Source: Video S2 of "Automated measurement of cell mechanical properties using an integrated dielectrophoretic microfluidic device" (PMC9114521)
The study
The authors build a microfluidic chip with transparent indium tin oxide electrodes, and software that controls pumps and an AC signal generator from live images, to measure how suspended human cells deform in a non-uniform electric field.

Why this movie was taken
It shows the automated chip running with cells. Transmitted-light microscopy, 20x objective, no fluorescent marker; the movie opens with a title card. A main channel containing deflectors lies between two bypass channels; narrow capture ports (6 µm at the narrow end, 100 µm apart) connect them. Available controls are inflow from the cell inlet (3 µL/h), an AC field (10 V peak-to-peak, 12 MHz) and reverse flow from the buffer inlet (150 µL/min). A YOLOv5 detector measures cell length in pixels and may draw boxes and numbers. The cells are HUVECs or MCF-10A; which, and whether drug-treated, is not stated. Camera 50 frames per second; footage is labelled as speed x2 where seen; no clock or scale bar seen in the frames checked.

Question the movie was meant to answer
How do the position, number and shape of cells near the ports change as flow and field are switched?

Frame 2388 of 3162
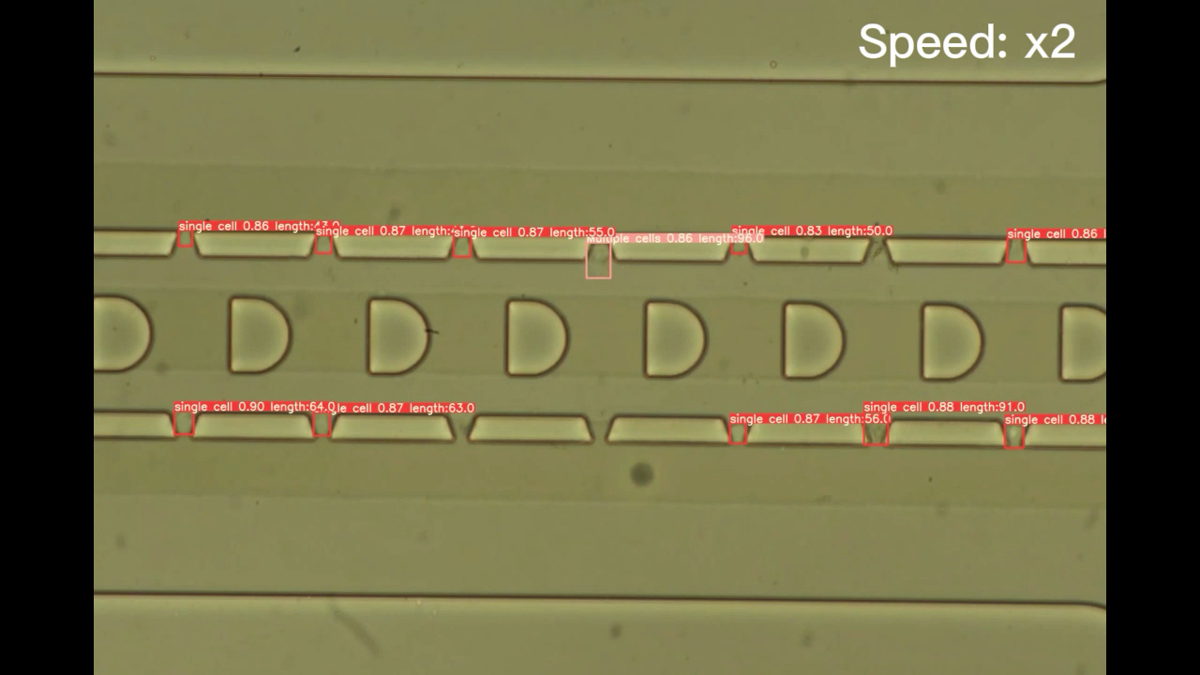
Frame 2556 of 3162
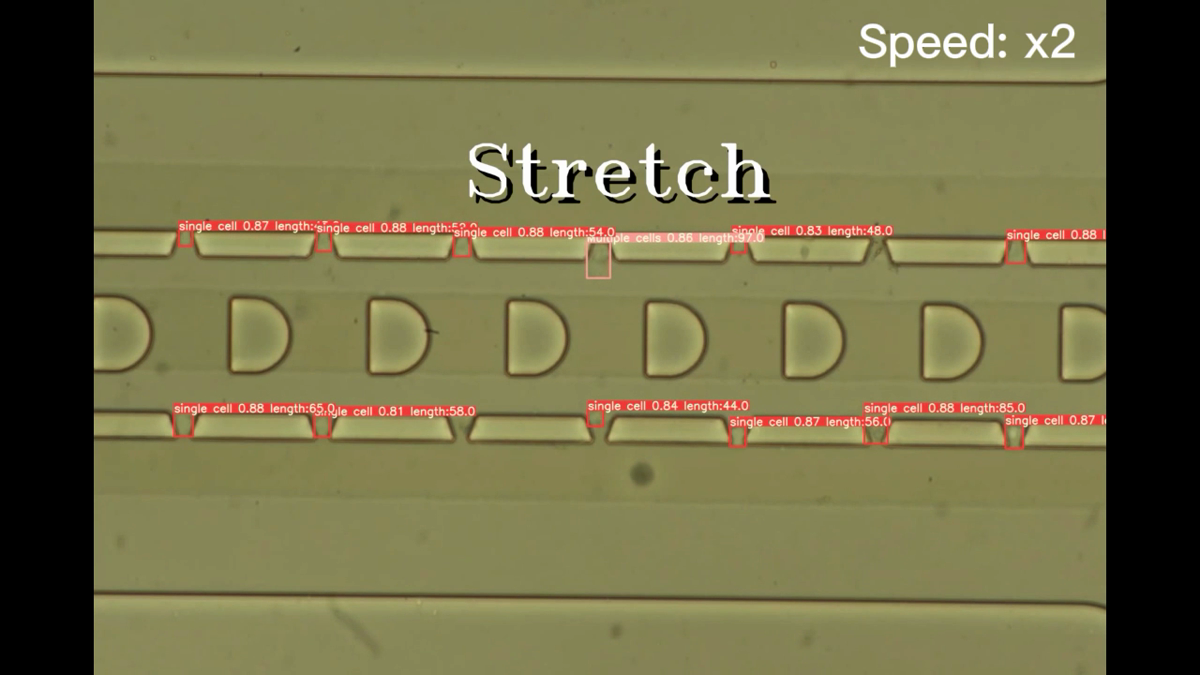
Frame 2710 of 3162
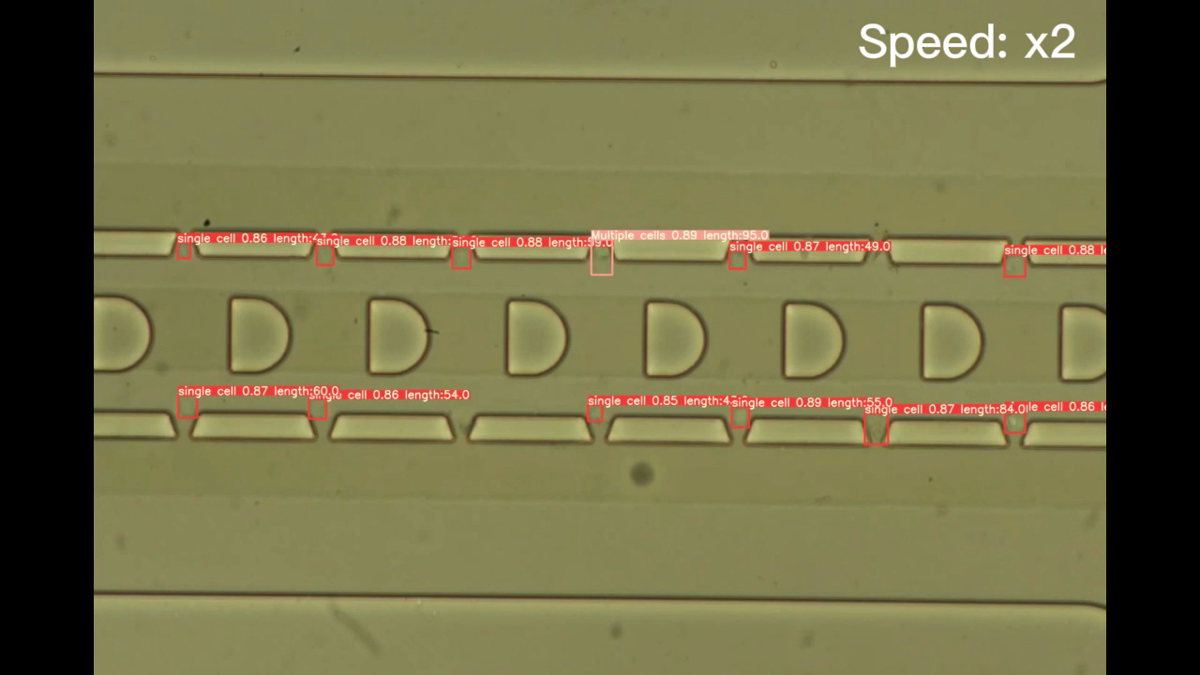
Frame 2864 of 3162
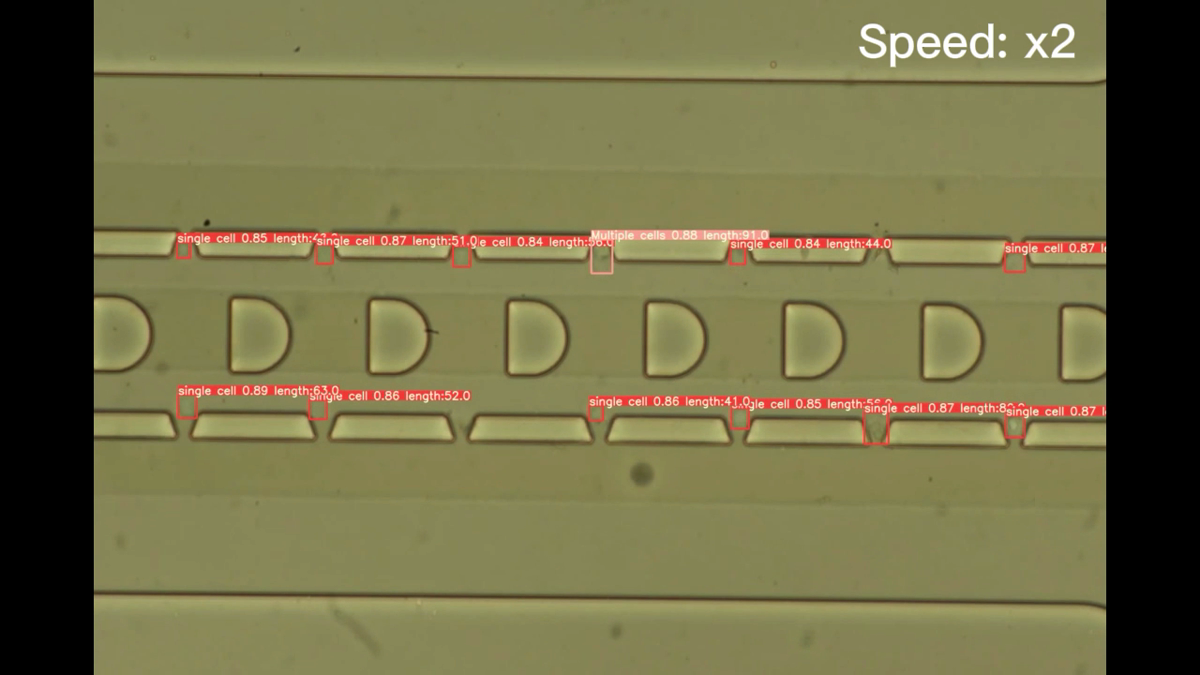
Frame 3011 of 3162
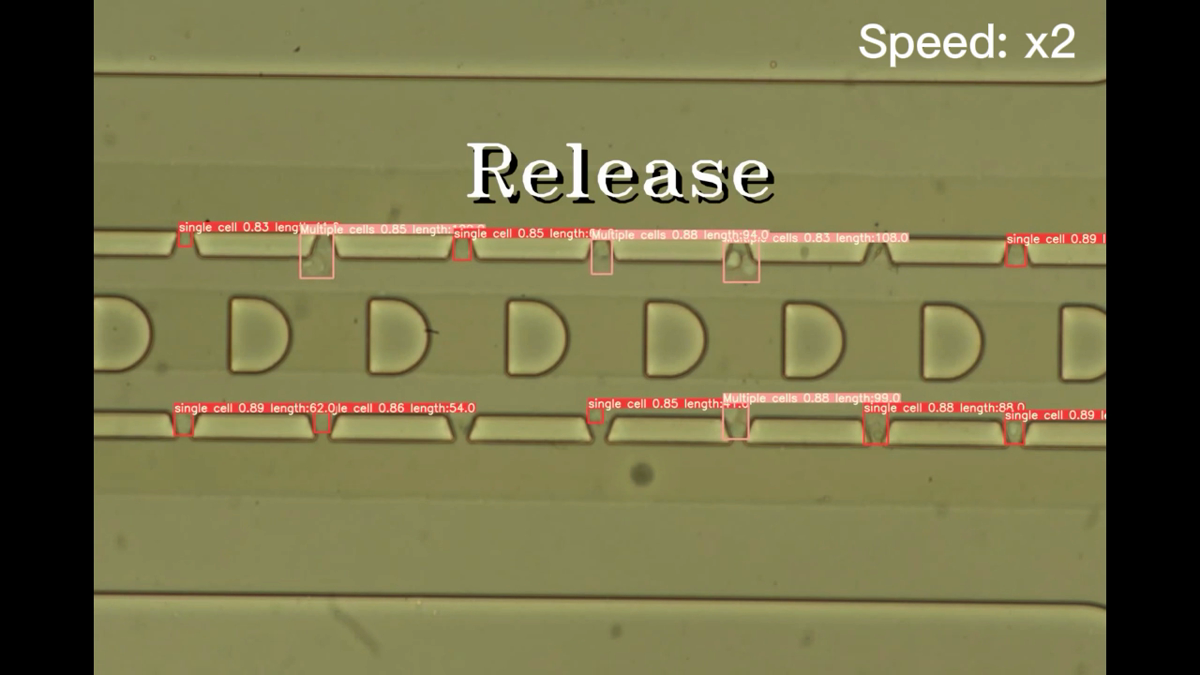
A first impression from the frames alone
In the second stretch several cells shorten or reseat and then slowly lengthen, more widely than the notes conclude. Seen: the most downstream sparser-side cell reads 65 before the shift, 57 in the notes as it shifts, 60 at 2616–2710, 61 at 2797 and 63 at 2864. Its neighbour reads about 58, then 50 (2616), 52 (2707), 54 (2710), 55 (2797) and 52 (2864). Opposite, the notes record 48 to 55–56 and about 55 to 59. So at least four cells at mouths lengthen after the outward shift. The return differs: two shorten when they slide back, while the most downstream stays at 62–63. Inference: cortical rounding as confinement eases, followed by field-driven viscoelastic creep, would give this delayed rise, with reversible and persistent parts that differ between cells. Reseating and detector noise are serious alternatives.

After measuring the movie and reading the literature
Some trapped cells read longer during electric stretching
In the second stretch, 3 of 10 readable trapped cells gradually read 4–8 length units longer and shortened when they slid back, but none narrowed reliably and all moved outward as they lengthened, so slow cell stretching cannot be separated from shifting in the port.

The tests named in the finding do not support it cleanly. A cell stretching on the spot should lengthen, narrow and keep its place. None of four cells narrowed reliably as its reading rose, and one widened significantly; the box centre moved outward with length in all four. The width test is weak, because the expected narrowing is about the size of the noise. Boxes hide the cell edges, so outlines could not be measured independently, and the bead movie has no stretch phase.

What remains is a narrower observation. In the second hold, 3 of 10 readable single cells rise gradually and then fall. One upper cell goes from 56–57 to 60, eases to 58 before switch-off, and ends at 52. Its neighbour drops to 48 at onset, climbs to 55–56 and returns to 48; measured from its pre-field 51–52, the gain is only about 8%. A lower cell stays at 55–56 until it leaves its port, then reads 55 to 59 and back to 54. Of the first reader's four cells, the upper two hold up. The lower-left pair does not: one makes a single step, and the other slides, shortens, lengthens, and is back at 52 before switch-off. Five more cells show no clean rise.

Field-off readings are steady to about one unit in two of the three risers, so the rise is more than jitter, but two other cells drift with no field. Two cells slide 2–3 pixels without lengthening, so sliding alone need not raise the number. The best single case is the cell whose box base does not move outward while its tip advances, 1 of 4 tested. Against it, that cell and its neighbour read nearly the same length at the same position going out and coming back, as emergence from a wedge would give.

I therefore put about 45% on real slow extension in those three cells and about 40% on reseating as the whole account. Creep, cortical rounding and true recovery are untested. The first hold repeats it in 1 of 5 readable cells, weakly.

The source paper shows before/after lengths and endpoint strains but no time course. Gradual strain and recovery in such fields is known for red cells, and seconds-scale creep for suspended nucleated cells in light traps. What is left as new is three unseparated time courses. A useful caution, which is inference: a wedged cell that never left its port spans 82–87, about 6%, near the paper's mean strains of 7–10%.

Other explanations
1) Reseating or progressive emergence from the wedge, with more of the cell visible: about 0.4 as the whole account for tB/tC/bE, 0.6 for bB. For: checks, centre shift in 4/4, length tracks position on return. Against: tG and tE slide without lengthening; tB's base does not move outward.
2) Detector box switching: about 0.15 overall, 0.5 for bA. For: bA's one-interval step, tB's 50→53 step (2623–2629), tE's jumps in hold 1. Against: tC's unit-by-unit course and quiet field-off readings.
3) Two-way enlargement (focus, tilt, swelling): about 0.15. For: tB widens with length (p=0.005). Against: lengths fall in 6–12 frames, fast for swelling to reverse; tC does not widen.
4) Field-independent drift: about 0.1. For: bB and bF drift with field off. Against: rises in the three cells start after onset or port exit.

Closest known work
Nearest opened: PMC5909407 (passages): red cells in a dielectrophoretic field strain gradually, recover gradually, and keep residual deformation after many cycles. Same: field creep and recovery. Differs: red cells, free outlines, repeated loading.
PMC5909413 (passages): red cells, 10 s field hold, recovery time 0.14 s. Differs: red cells, no wedge.
PMC3982451 (passages): suspended nucleated HL60 cells creep over a 4 s optical stretch, edges tracked to <40 nm. Differs: light, not field.
PMC9114521 (source, opened): same device, endpoint strain only.
PMC6033869 (not opened, abstract only): red-cell electrodeformation model.
Left as new: only the time course of 3 cells at capture ports, not cleanly separated from reseating. No such curve was found in 8 searches.

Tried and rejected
Texture registration to split stretch from slide: unreliable. Raw-outline segmentation: boxes cover edges. Stiff-bead control: no stretch phase. tE and bF in hold 1 as creep: jumps, and no fall at switch-off. Length–width, length–base and length–centre tests added at review: mostly against pure stretching, so interpretation lowered from partly supported to cannot tell. Hold-1 recount: weak repetition only.

